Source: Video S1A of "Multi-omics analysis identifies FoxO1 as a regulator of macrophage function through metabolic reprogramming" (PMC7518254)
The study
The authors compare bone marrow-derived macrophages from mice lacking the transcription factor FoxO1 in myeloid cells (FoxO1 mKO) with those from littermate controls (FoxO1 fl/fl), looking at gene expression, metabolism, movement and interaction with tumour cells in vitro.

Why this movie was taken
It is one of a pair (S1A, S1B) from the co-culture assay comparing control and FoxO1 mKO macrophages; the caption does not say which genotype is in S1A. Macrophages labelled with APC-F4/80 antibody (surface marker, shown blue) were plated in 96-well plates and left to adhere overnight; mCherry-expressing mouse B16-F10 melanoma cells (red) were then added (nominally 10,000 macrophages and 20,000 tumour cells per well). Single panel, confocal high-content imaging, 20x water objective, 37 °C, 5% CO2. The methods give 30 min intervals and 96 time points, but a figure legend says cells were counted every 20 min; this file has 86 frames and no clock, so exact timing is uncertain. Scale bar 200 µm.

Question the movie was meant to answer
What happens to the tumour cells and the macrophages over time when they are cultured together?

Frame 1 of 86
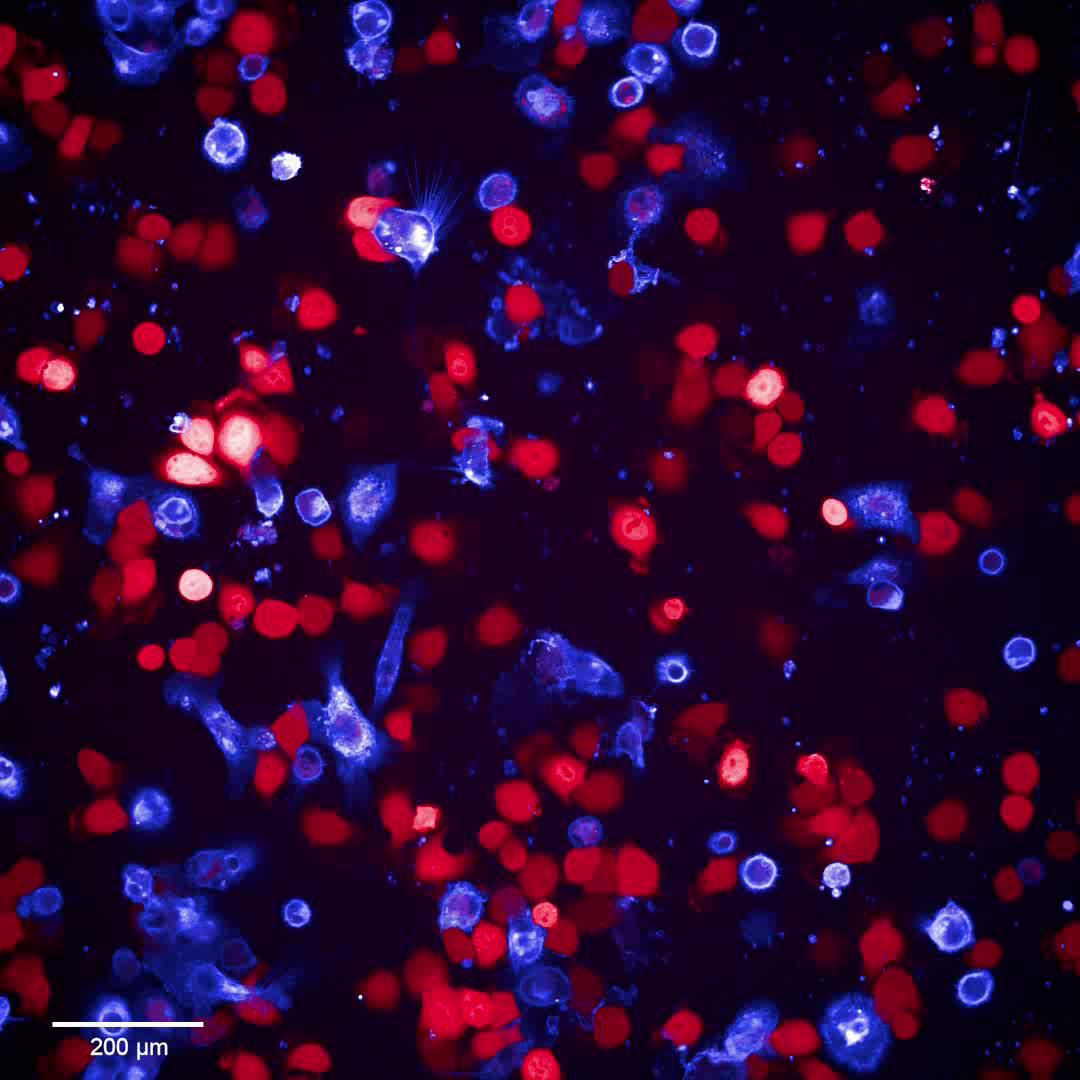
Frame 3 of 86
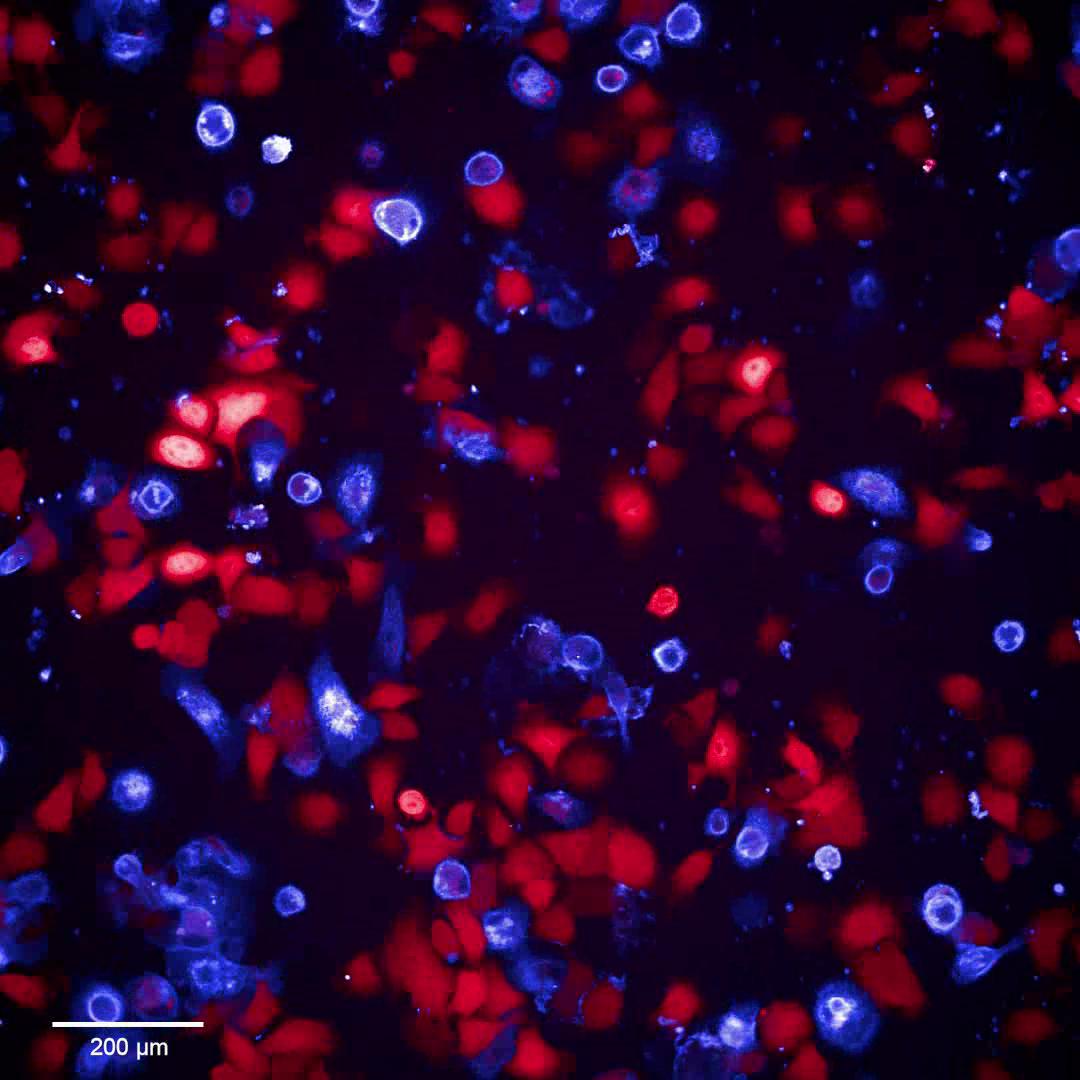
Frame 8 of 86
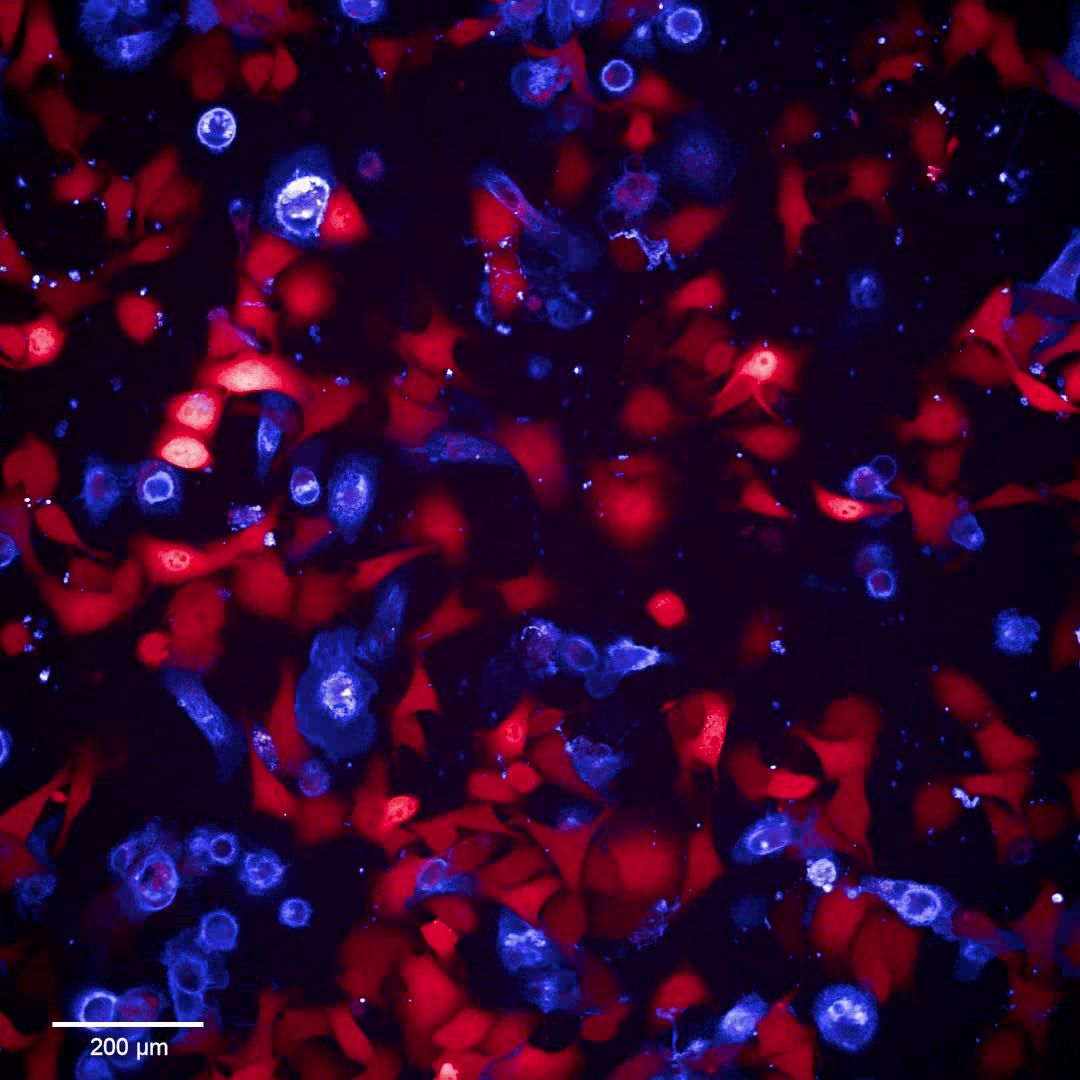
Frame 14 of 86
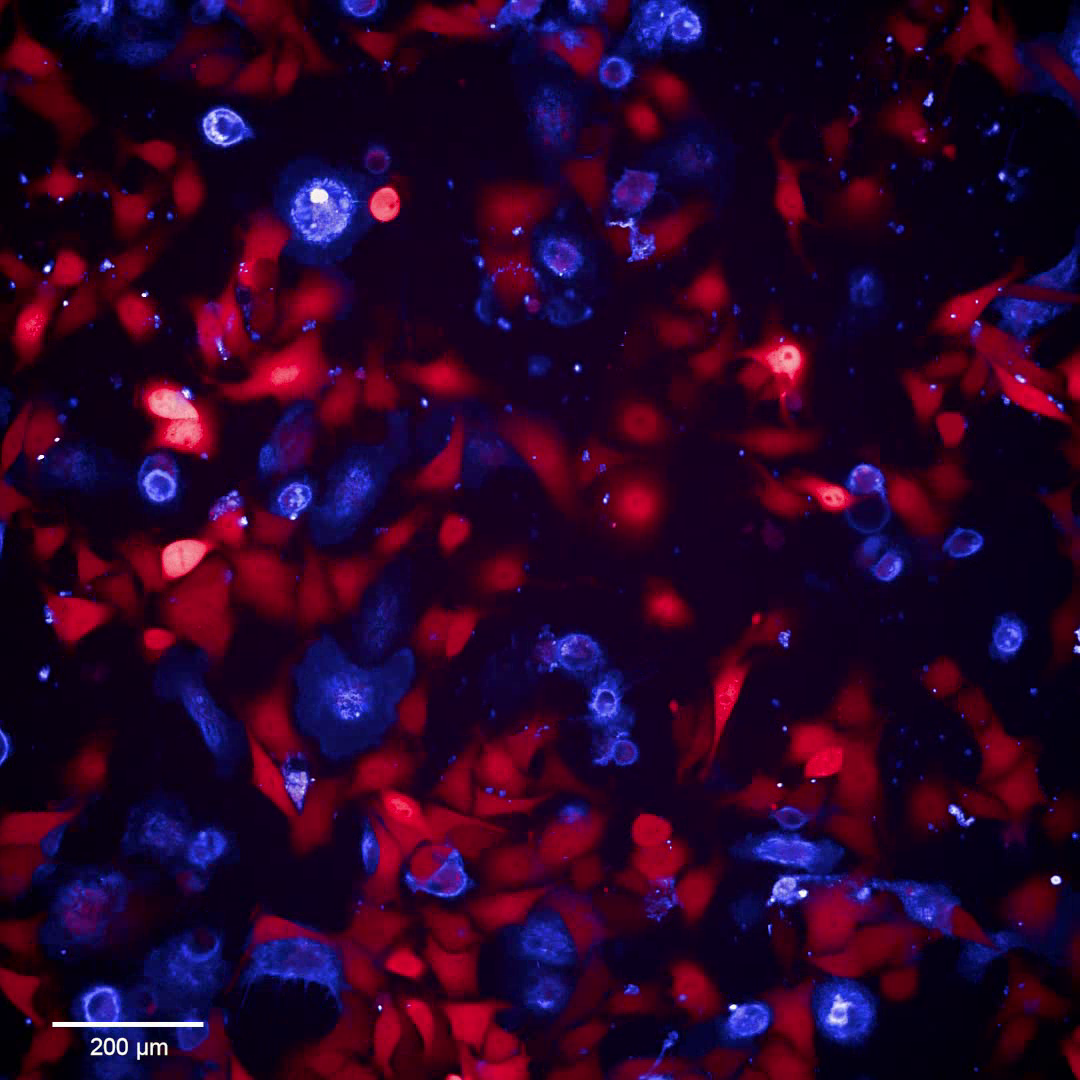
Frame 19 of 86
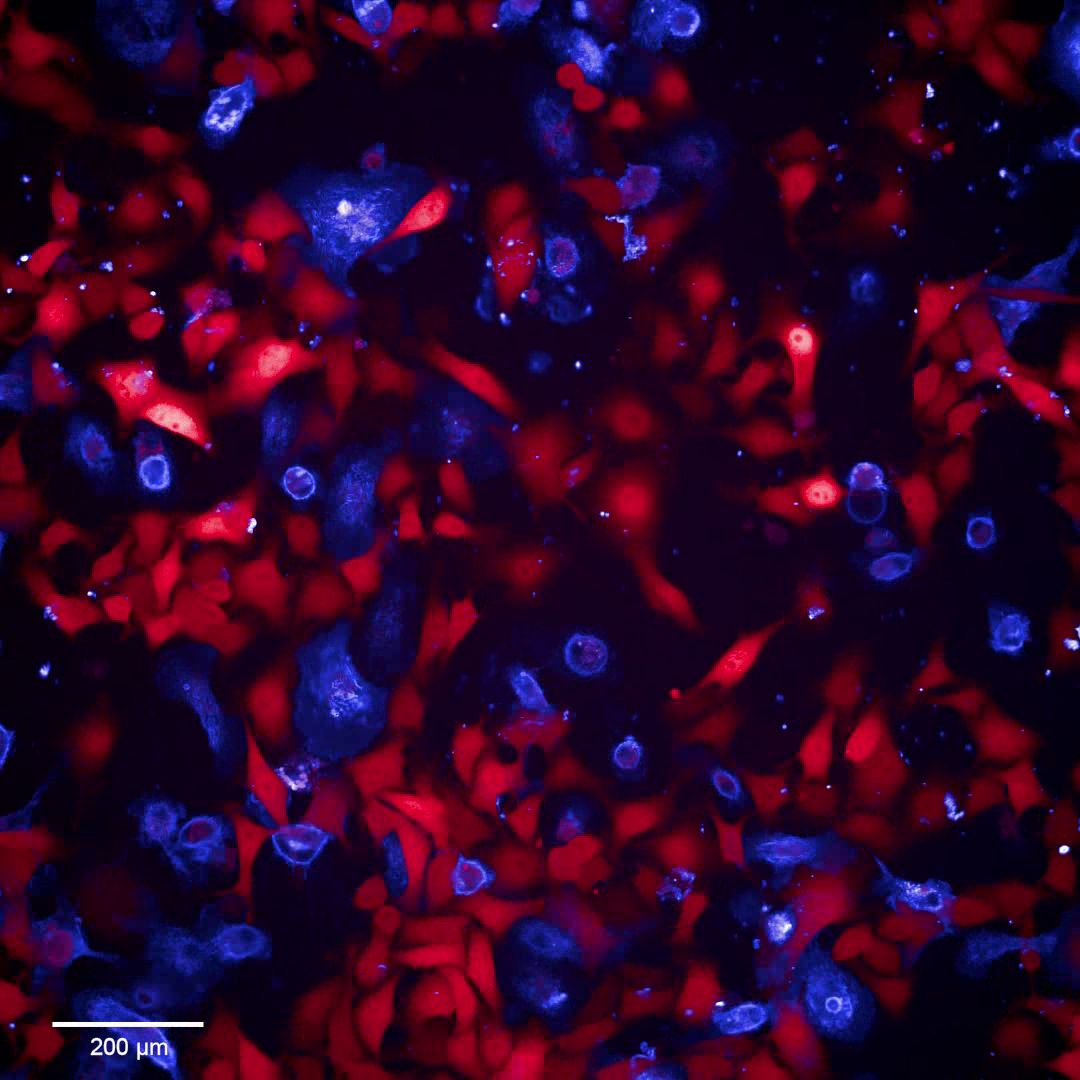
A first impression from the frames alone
Some melanoma cells stop dividing and become giant, tall cells that other tumour cells do not overgrow. Seen: from about frame 43 the central cell is a broad, blurred mCherry dome with nucleoli visible in places. It stays single while its neighbours divide repeatedly, and by frames 72-85 a dark rim separates it from the cobblestone sheet. The notes traced it back to frame 1 as one undivided cell. Several similar domes are scattered among normal cells. Inference: cell-cycle exit with continued growth, by endoreplication, failed cytokinesis or senescence. The dark rim may be a thin skirt or a raised edge. Whether macrophages influence how often these cells form is unknown, because there is no tumour-only well. Cell fusion is not excluded.

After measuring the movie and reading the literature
A few melanoma cells grow giant, rarely dividing
Among ordinary dividing mouse melanoma cells, 13 giant fried-egg-shaped cells were marked in one field; four were followed through nearly the whole movie without dividing, one divided, and eight could not be followed throughout, and giant cells of this kind are already known in cancer cell cultures.

What could not be tested comes first: the movie has no DNA label, senescence marker or z-stack, and there is no tumour-only movie. Ploidy, cell-cycle exit, height and any macrophage effect are therefore inferred or open.

What is seen: 13 giant red cells were marked in the final sheet, each with a bright smooth centre and a dim broad margin. Large nucleoli are visible in six. In the seven whose outlines were measured, the footprint was about five to nine times that of a segmented neighbour, a rough scale. In the four rims compared, red exceeds a cell-free gap and F4/80 is low, which favours a thin skirt of the same cell. A template built after seeing these cells recovers all 13, but also fires on round cells at frame 1, so it cannot date them. The optical plane lies 1.6 um above the plate, so thick cells look like blurred domes.

Division: four of 13, including the reader's central cell, show none over essentially the whole movie. One of 13 does divide: L was a skirted giant by frames 6-11, rounded up, and split at frames 14-15; one product became a dome again and stayed single. The other eight are unresolved over the full period. The original 'stop dividing' must be narrowed to these four cells and this movie.

Growth: footprints rise, but the integrated signal in H does not rise steadily and that in A is contaminated by a brightening sheet. Continued growth in mass is not shown. A was already among the largest cells at frame 1, whereas H was average. Neighbours lap onto several margins, so freedom from overgrowth holds mainly for the cores.

Comparison: S1B, apparently the control, gives 1 strong hit at frame 85 against 14 (5 against 15 at the looser threshold), from one field each with different focus and crowding. Another mKO field in Fig. 3c shows similar cells; the tumour-only panel is too coarse. No causal claim about macrophages or FoxO1 follows.

The figures tied to this assay (Figs 3, 6, S3) and the searched text report counts, speed and phagocytosis, not giant cells; Figs S1, S2 and S4-S7 were not opened. Spontaneous, slow-dividing giant cells are documented in tumour lines, including a filmed mouse sarcoma line, and their formation has been filmed with nuclear markers. What remains new is only an example in B16-F10 co-culture.

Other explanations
1) Permanent exit or senescence with continued growth: about 20%. For: 4 of 13 do not divide. Against: 1 of 13 divides, no markers, no clear mass rise in H. This is a competing state for the same giant cells, so it overlaps with the best explanation.
2) Out-of-focus rounded cells or stacks: about 7%. Against: one core with stable nucleoli and a boundary neighbours pack against. For: S1B dome-like hits include its blurred lower-left corner, and the template fires on round blurred cells at frame 1.
3) Macrophages filled with tumour material: under 5% for most. Against: diffuse red with nucleolar exclusion, low blue. For: F4/80 fades (mean blue 47 to 25), so late low blue is weak evidence. M (centre 31) is least certain.
4) Fusion: 5-10%. None seen in A, D, H, I; origins of the others unresolved.
5) Macrophages or FoxO1 loss cause the giants: about 5%. One field per condition, different focus and density; A already large at frame 1.

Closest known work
Nearest opened: PMC5923373 (passages): tumour lines contain spontaneous giant cells that stop or divide very slowly, and a mouse fibrosarcoma line was filmed forming multinucleated giants, which could divide. Same: untreated line, rare, slow giants, some division. Left as new: only the B16-F10 co-culture example. PMC9957731 (opened in passages): time-lapse of giant ovarian cancer cells forming by endoreplication and failed cytokinesis; differs by organoids and nuclear markers that show mechanism. PMC6199859 (abstract only): staurosporine-induced giant A549 cells that rest, then divide; drug-induced. PMC13256055 (abstract only): giant cells as a senescence-linked state. Searches for B16 giants and macrophage-induced giants found no direct match; the search covers open titles and abstracts only.

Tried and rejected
Automatic cell counts (331 to 549 objects): over-split at frame 1, so not used for division number; neighbours dividing is seen by eye only. Integrated red as a volume proxy: contaminated by neighbours. Dome template at early frames: fires on settling round cells. Absolute sizes in um: scale bar doubtful. Matching S1A to a Fig. 3c row by eye failed. Frames 85 and 86 are near-duplicates. Stack and macrophage readings rejected for most domes, not for M.

